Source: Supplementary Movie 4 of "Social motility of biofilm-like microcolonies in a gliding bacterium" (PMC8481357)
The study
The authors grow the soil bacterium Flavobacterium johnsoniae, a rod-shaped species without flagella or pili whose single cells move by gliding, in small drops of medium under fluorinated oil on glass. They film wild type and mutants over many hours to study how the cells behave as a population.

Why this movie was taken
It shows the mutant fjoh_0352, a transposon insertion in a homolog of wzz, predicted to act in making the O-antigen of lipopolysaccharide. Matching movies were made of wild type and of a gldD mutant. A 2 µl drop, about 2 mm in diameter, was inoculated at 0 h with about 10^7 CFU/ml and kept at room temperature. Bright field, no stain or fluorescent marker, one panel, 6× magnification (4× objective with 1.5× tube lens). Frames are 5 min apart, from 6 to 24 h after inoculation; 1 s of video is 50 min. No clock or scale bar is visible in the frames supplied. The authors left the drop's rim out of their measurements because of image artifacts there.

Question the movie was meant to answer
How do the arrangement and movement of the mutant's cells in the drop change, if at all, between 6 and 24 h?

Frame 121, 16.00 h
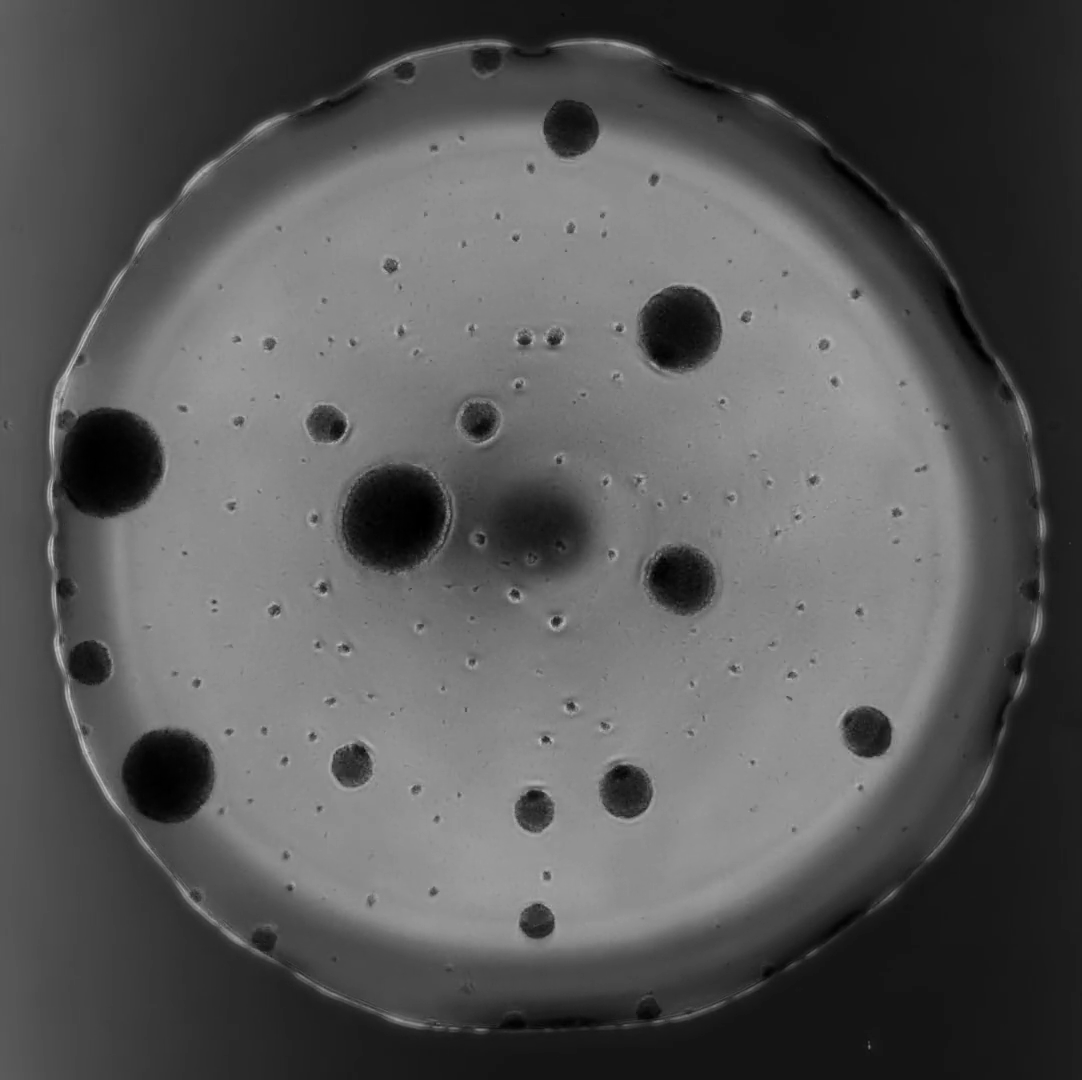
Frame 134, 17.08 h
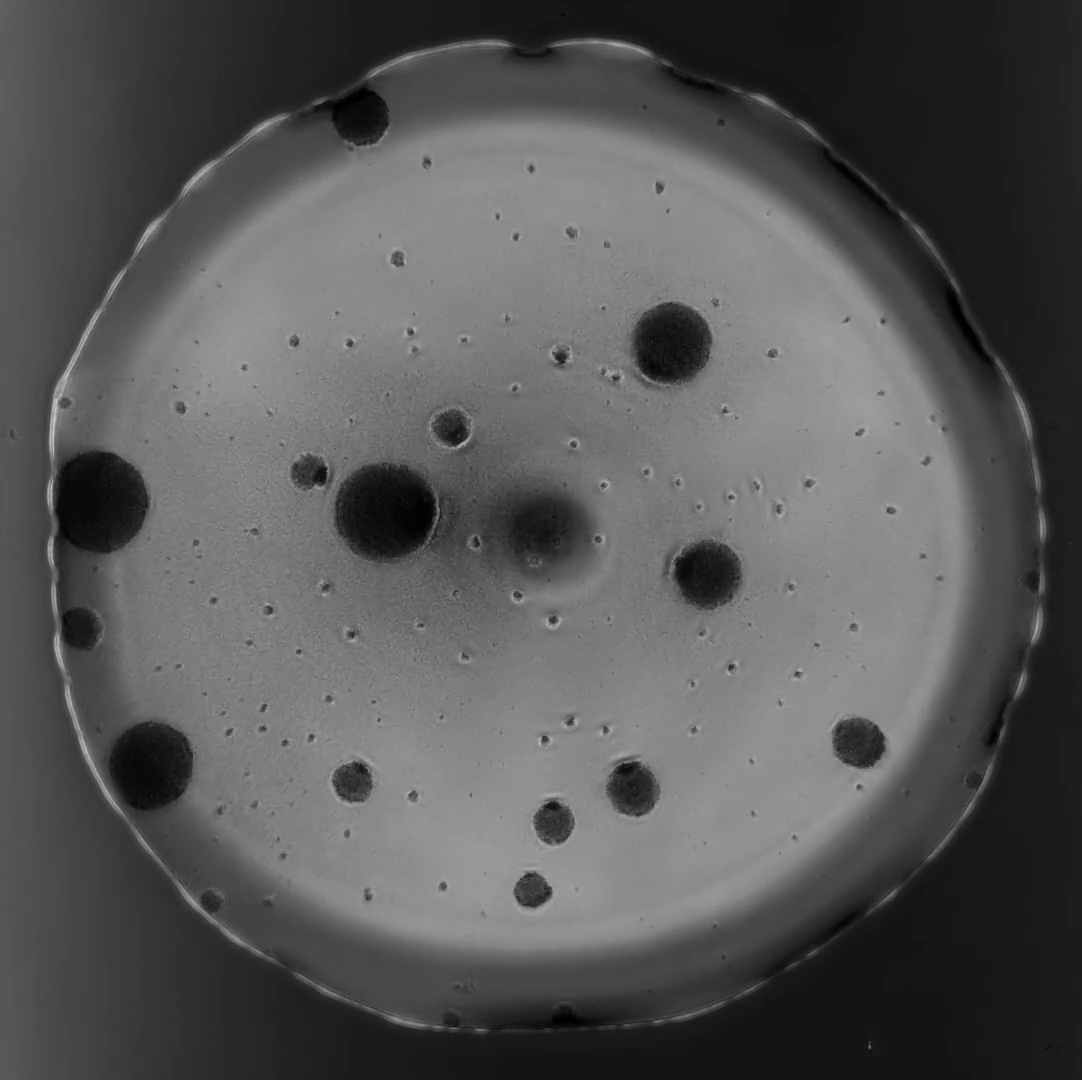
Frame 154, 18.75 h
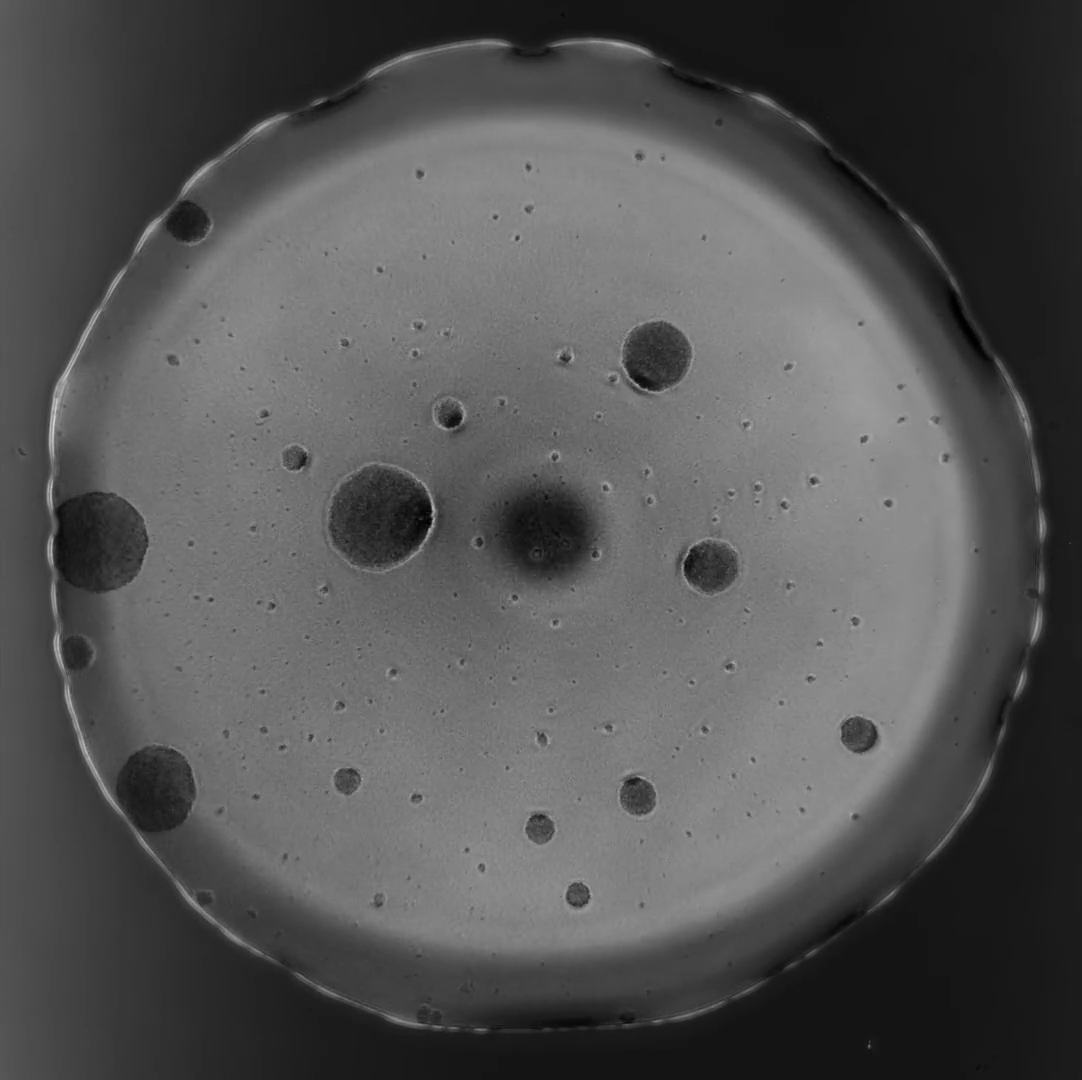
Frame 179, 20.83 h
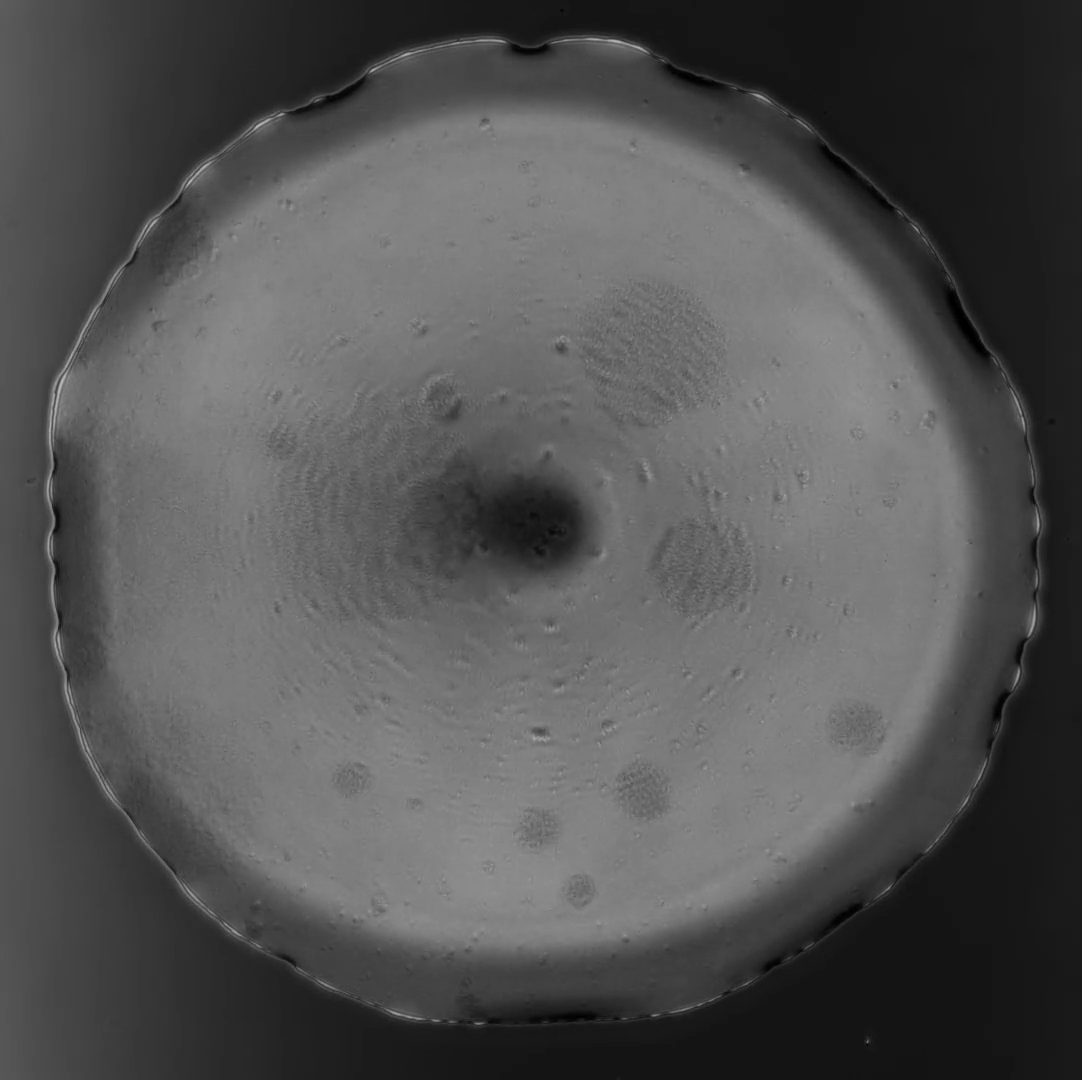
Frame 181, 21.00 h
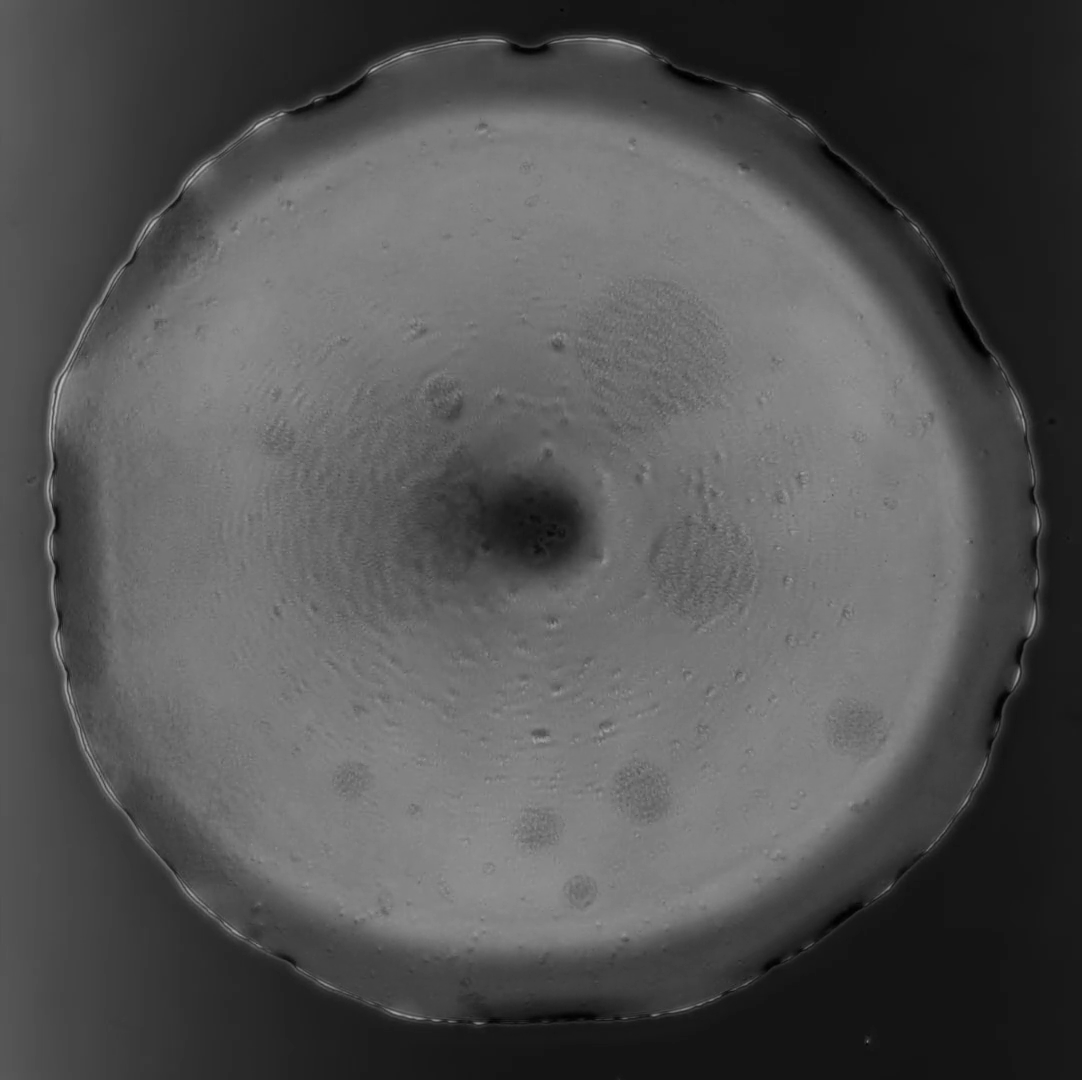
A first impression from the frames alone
Loosening colony expands as a sharp-edged disc at nearly constant front speed, after a separate shrinking phase. The large body first narrows (16.5 to 18.2 h), then reverses and widens. Rough contact-sheet widths are 210 µm at 18.75 h, 260 at 19.33, 315 to 320 at 19.83 and 380 at 20.33 h. That is close to linear in time, about 1 µm/min at the edge, and the edge stays distinct until about 20.3 h. Simple diffusion or cells leaving independently should blur the edge and slow with time, and a relaxing viscous drop should also slow. Single gliding cells are reported at 1 to 2 µm/s, far faster than this front. Dispersal may therefore have two steps: surface erosion, then collective spreading of a still connected body, driven perhaps by internal cell motion, matrix swelling or progressive loss of cohesion.

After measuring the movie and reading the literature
Bacterial balls stretch throughout as they disperse
In one drop of a mutant gliding bacterium, nine of nine well-tracked cell balls shrank and then widened late in the culture, and in the three largest the inside stretched along with the edge instead of the edge alone creeping outward.

Flavobacterium johnsoniae gathers into balls of cells that later vanish. The paper calls this dispersal into single cells and plots falling diameters. The first reader noticed that the largest ball of the fjoh_0352 mutant shrinks, then spreads as a sharp disc at seemingly constant speed.

Three tests that would settle the cause could not be run: z-stacks to separate flattening from swelling, calibrated mass, and a check that CCCP still acts hours after it was added.

The reversal is real in this drop: 9 of 9 well-tracked bodies shrink and then widen. The three largest lose 14-22% of radius, then reach 2.2-2.7 times their minimum. The edge stays distinct to about 20 h. Constant speed fails in 3 of 3: the front accelerates and then eases, and a square-root law fits worst.

The more telling result is inside. In the three largest bodies, interior strain matches edge strain in 6 of 6 measurements at frames 164 and 170, above the background scatter. Frame 158 is within noise, and one body fails there. Of two smaller bodies, one agrees and one differs about twofold. Edge speed rises with size (r = 0.98, n = 9), though strain is lower in small bodies. Thus, for large bodies, the whole remaining ball stretches; 1 µm/min is one body's peak and not a characteristic speed.

Light attenuation falls 60-63% as the three large balls shrink, and goes on falling while widening begins, so the stages overlap. It is then nearly flat in two of them (-1% and -11%), but drops 18% in the third, 27-38% in six smaller ones, and clearly in all 11 wild-type bodies. Conserved material is therefore not general.

Widening recurs in all three other movies opened, 11 of 11 tracked bodies each. Wild type shrinks first, 11 of 11. With CCCP, which blocks gliding, bodies still widen; in wild type the grains drift apart and interior matches edge in 8 of 12 cases. Treated fjoh_0352 widens only 14-27%, and seemed to pale earlier. This argues weakly against gliding as the sole driver, with one drop per condition.

A change in the drop's optics is unlikely because nearby background does not dilate on average, although the rim reading is imperfect.

Cause is untested: cohesion loss with settling, matrix swelling and residual motion all fit. The source paper sketches a flattened late colony and shows pale CCCP discs without measuring either. The opened papers report cohesion loss and osmotic swelling in Vibrio, but no whole-body stretch during dispersal; the search was limited.

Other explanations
1. Constant-speed surface front or outward-gliding layer (0.08). For: sharp edge. Against: interior moves too (6 of 6), speed not constant (3 of 3).
2. Independent escape or diffusion as cause of widening (0.07). For: attenuation does fall in small and wild-type bodies, and edges finally blur. Against: square-root law worst in 3 of 3, edge sharp, interior moves coherently.
3. Settling or height collapse of a softened mound. For: Fig. 2a sketch; attenuation nearly flat in A and B. Needs z-stacks. This is a form of the preferred reading, not excluded by it.
4. Matrix swelling. Fits affine strain; no direct evidence. Also a form of the preferred reading.
5. Residual motility as driver. CCCP bodies still widen (22 of 22), but treated fjoh_0352 does so slowly, 0.4-0.6% per frame, which could mean that motility speeds it; different drops and no washout check.
6. Drop thinning or optical magnification (0.07). Against: background patches do not dilate on average; onset differs by body. Weak point: the bottom rim reading is steady over frames 150-190 (958 to 955 px) but jumps from 889 at frame 140 to 958 at 150, so that detector is unreliable there; the top rim moves 15 px over 150-190. Dark crescents and stripes are probably optical.
7. Frame repeats or illumination jumps: blips near frames 152, 159, 180 do not produce steps in radius.

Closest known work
Nearest: PMC8481357 (source; opened): same bodies and dispersal stage, flattened mound sketched. Left as new: re-widening measured body by body, not at constant speed, with interior stretch equal to edge stretch in the three largest.
PMC11695861 (opened, passages): Vibrio cholerae cell-matrix attraction turns repulsive with age and groups disperse; same idea of cohesion loss, no whole-body dilation in passages read.
PMC5569112 (opened, passages): matrix osmotic pressure swells V. cholerae colonies, 16% in diameter without growth; same physics as one candidate, but during growth and far less than 2.2-2.7 fold.
PMC8445170 (opened, passages): synchronised Neisseria meningitidis microcolony dispersal; no expansion law in passages read.
PMC13524836 (abstract only): self-made hydrogel ejects B. subtilis cells; local and directional.
PMC7768729 (abstract only): V. cholerae dispersal genes.
PMC4536489 (abstract only): artificial staphylococcal biofilms soften and disassemble with pH.
PMC7918930 (abstract only): F. johnsoniae film spreading on agar, a growth-stage process.

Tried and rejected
Constant front speed and square-root spreading: rejected by fits (3 of 3). Two cleanly separate stages: narrowed, because attenuation falls while widening starts. Conserved attenuation as a general rule: dropped (2 of 9 fjoh_0352 bodies within 11%, 0 of 11 wild type). Size-independent strain: narrowed to the three largest. Proton motive force needed for loss: dropped; CCCP frames 1-39 were not tracked and treated fjoh_0352 looks paler by frames 30-40. Size scaling of speed: r = 0.98 (main), 0.74 (wild type, narrow size range), 0.89 (fjoh_0352 + CCCP), -0.06 (wild type + CCCP, one body mistracked). Interior-edge agreement in CCCP wild type: 8 of 12, with four mismatches, one from edge mistracking; no background null there. First single background control read -0.043 at frame 164, so 14-patch nulls were run at three frames. Background texture itself moves about 1.1-1.2 px per 2 frames. Interior motion before expansion (frame 140) too noisy to judge compaction. Rim bodies excluded. Two scripts returned nothing and were rewritten.

